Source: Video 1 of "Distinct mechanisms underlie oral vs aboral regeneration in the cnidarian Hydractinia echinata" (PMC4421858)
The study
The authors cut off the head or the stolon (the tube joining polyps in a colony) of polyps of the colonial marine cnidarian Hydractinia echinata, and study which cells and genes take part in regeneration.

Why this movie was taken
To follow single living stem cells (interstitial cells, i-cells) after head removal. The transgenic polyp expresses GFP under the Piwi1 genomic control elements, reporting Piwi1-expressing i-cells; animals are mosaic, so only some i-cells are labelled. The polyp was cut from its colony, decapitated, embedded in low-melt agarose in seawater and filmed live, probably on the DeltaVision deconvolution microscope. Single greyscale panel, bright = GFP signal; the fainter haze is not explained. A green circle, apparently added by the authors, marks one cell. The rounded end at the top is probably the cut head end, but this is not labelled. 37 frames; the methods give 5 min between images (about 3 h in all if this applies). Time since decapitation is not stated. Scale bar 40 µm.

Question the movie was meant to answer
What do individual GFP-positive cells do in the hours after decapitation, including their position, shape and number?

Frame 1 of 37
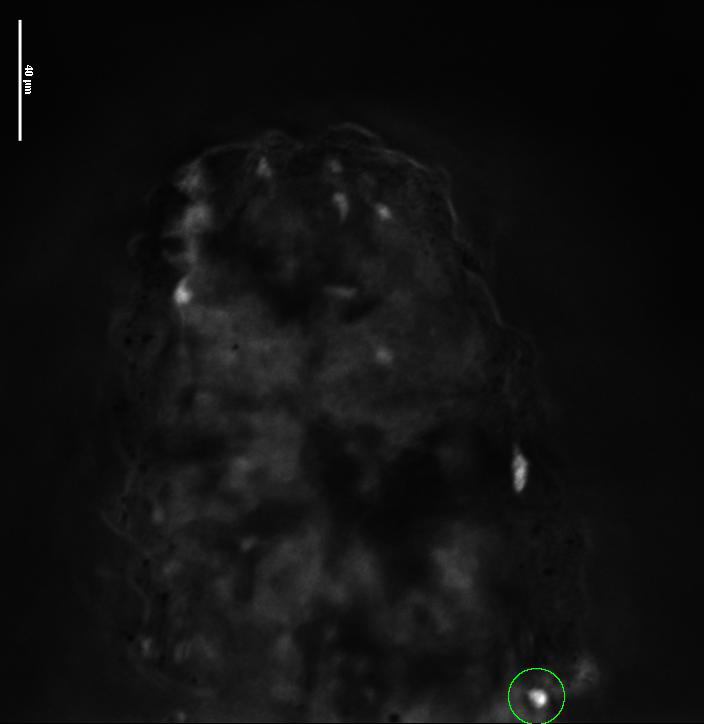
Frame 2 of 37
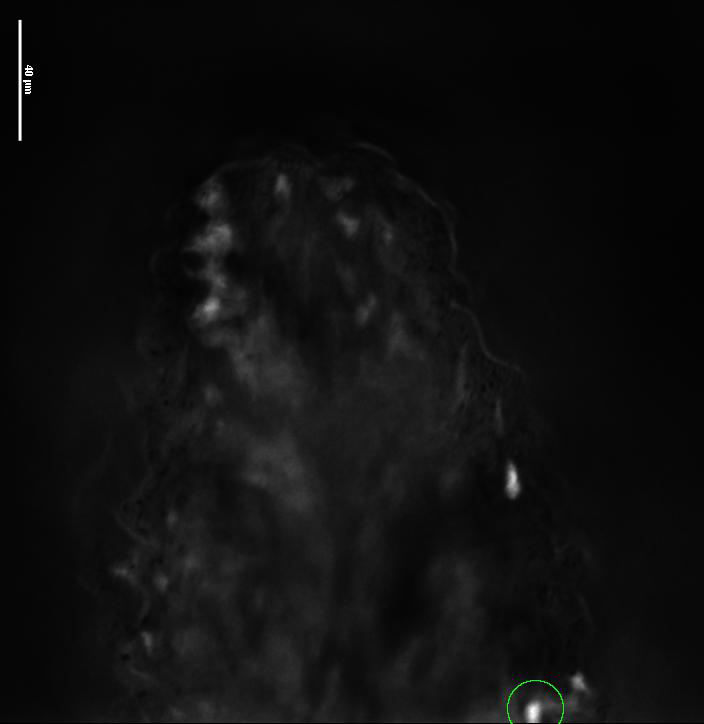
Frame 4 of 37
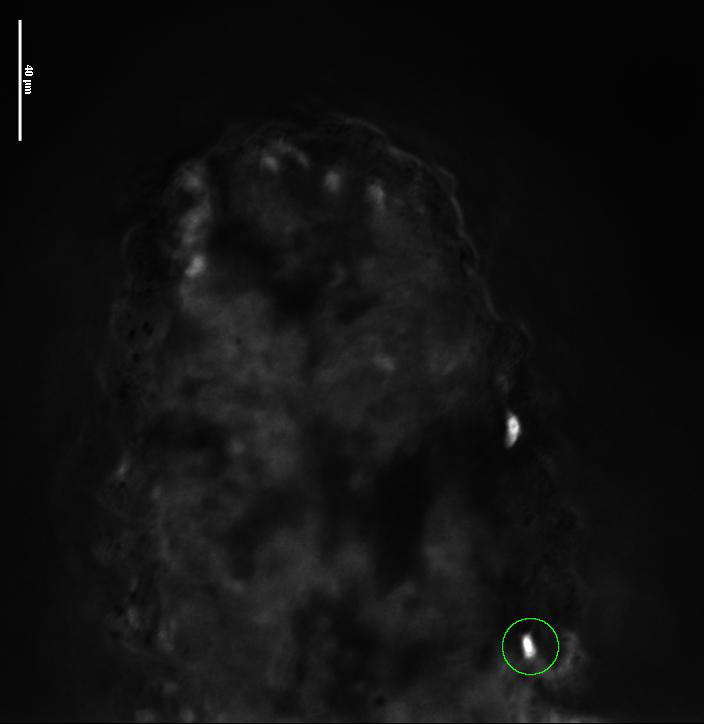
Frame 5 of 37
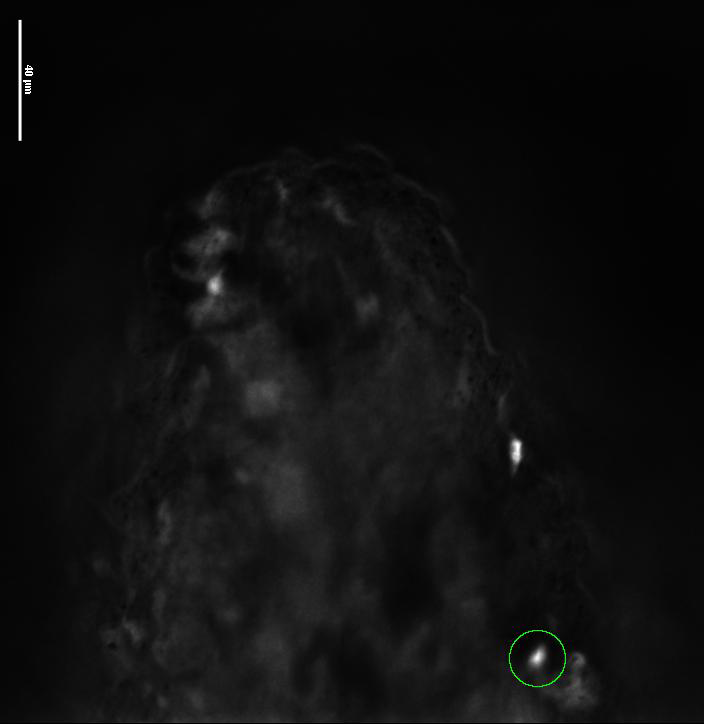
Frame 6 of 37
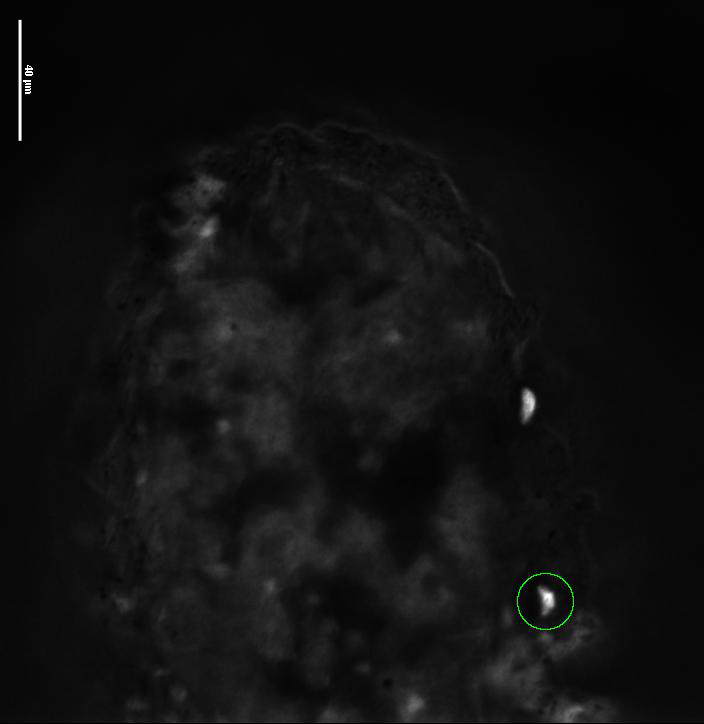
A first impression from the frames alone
A single i-cell makes a long, persistently headward run from almost 200 µm below the wound. The distance from the circled cell to the visible tip falls from about 190 to about 73 µm by frame 31. The deeper gut pattern stays near its starting position, and the stump repeatedly contracts and refills. No sustained baseward run interrupts the trend; reversals are brief and track contractions. If the tracking holds, this suggests a directional cue or guidance structure acting far from the cut, because a random walk should give more reversals. A textured patch low on the flank also stays near the base while the cell leaves it, though its identity between frames is uncertain. The movie cannot show that the wound causes the run, since there is no uncut control.

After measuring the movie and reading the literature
Stem cell moves toward severed head end
In a beheaded polyp one marked stem cell moves at least 80 µm toward the cut end while a neighbouring stem cell hardly moves; this is the migration the authors filmed and reported, only 3 of 7 cells that could be followed automatically went clearly headward, and nothing shows that the wound steers them.

The tests that would show wound guidance (an uncut polyp, a basal cut alone, many cells tracked against labelled epithelium) cannot be run on these files. The test that could be run came out mixed: blind linking of all GFP spots gave 7 usable tracks, 3 headward, 2 baseward and 2 nearly flat.

What is seen is narrower. One Piwi1-GFP+ cell low on the right flank approaches the stump tip from 193 µm in frame 1 to 113 µm in frame 18; the circled object then reaches 74 µm by frame 31. The reader's distances are right. A control the reader did not use shows that this is not tissue drift: a GFP+ neighbour nearer the wound stays 97-118 µm from the tip while the gap to it closes from 75 to 15 µm, in 13 of 17 steps, and the interior haze returns to within about 8 µm vertically. Slip between cell layers is untested.

The second half of the run is less safe. At frames 18-19 one of two adjacent cells disappears, and the circled object lies where the still neighbour was. Brightness and tilt favour the authors' tracking; position favours a swap, and the blind linker made exactly that swap. I hold 80 µm as secure and 119 µm in one cell as about 60% likely. After frame 30 the approach stops, and only 19 of 30 single steps were headward.

Other movers: one hand-linked cell goes from 125 to 52 µm and then stops. In Video 2 the author-chosen cell also advances while the remaining GFP signal does not, though only 66 of 113 steps are headward.

Active migration is well supported for these three cells. A headward bias of the population is only somewhat likely from the movies. A wound cue acting 200 µm away is untested. Oral migration of differentiating i-cells is described in mature animals, and the paper's scheme has i-cells going to the head stump but not the stolon stump, which fits body polarity at least as well as a wound signal.

The finding belongs to the source paper. Its Video 1 title, Figure 5F and Results state that i-cells migrate from the lower column to the blastema, its EdU and marker figures show them at the tip by 24 h, and its Discussion allows for i-cells that do not migrate. What remains is a few measurements from one polyp. It is real, ordinary and scored low.

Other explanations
1. Passive carriage by tissue: against, neighbour and haze and Video 2 bulk GFP; slip between cell layers untested. About 5%.

2. Identity swap at f18-19: for, position and the blind linker; against, brightness, tilt and the authors' circle. About 40%. It would cut the single-cell run to 80 µm and mean the formerly still neighbour then moved.

3. Body-axis (oral) migration independent of the wound: for, oral migration of differentiating i-cells described in the mature animal, and the paper's scheme in which an isolated polyp cut at both ends sends i-cells only to the head stump (Fig 7B), which speaks against a generic wound cue; against, static intact polyps have few i-cells in the head. About 50%.

4. Persistent but unbiased movers, picked afterwards: for, 2 of 7 baseward tracks and author selection; against, EdU cells accumulate at the tip by 24 hpd. About 30%.

5. Long-range cue from the head wound: for, EdU and marker accumulation at the stump after decapitation; against, a neighbour closer to the wound barely moves, and the run stalls. About 25%. Rivals 2-5 overlap.

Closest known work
Nearest: PMC4421858 (opened, passages and figures; the source). Same movie, same cell, same conclusion. Left over: numbers for speed and gap closing, the stall, and the ambiguous identity at f18-19, none of which I found there.

PMC9173746 (opened, passages): Hydractinia i-cells differentiate while migrating orally in the mature animal; same direction, no wound.

PMC10234598 (opened, passages): i-cells migrate across fused stolons; different setting.

PMC7524552 (opened, passages): long-range i-cell recruitment in regenerating Clytia medusae; different animal and organ.

PMC9449814 (opened, passages): restates i-cell migration as the blastema source.

PMC7098123 (opened, passages): its references name Künzel 2010 and Boehm & Bosch 2012 on i-cell migration; both unread, so leads only.

PMC8660829 (abstract only): directed stem-cell migration to gut wounds in fly.

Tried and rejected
Drift and contraction: rejected as the cause. Tip threshold: slope insensitive. Duplicated frames: none; f36-37 are only unusually alike. Saturation: few pixels. Blind linking of all spots: run; it weakened the population claim and reproduced the possible swap, so my earlier statement that no cell is clearly baseward is withdrawn. The linker is weak: 7 tracks, gate-dependent, and one baseward track (f26-33) is the parked third cell. First Video 2 tip detector was rough and was replaced. Fig 5F to movie frame: no match by eye.

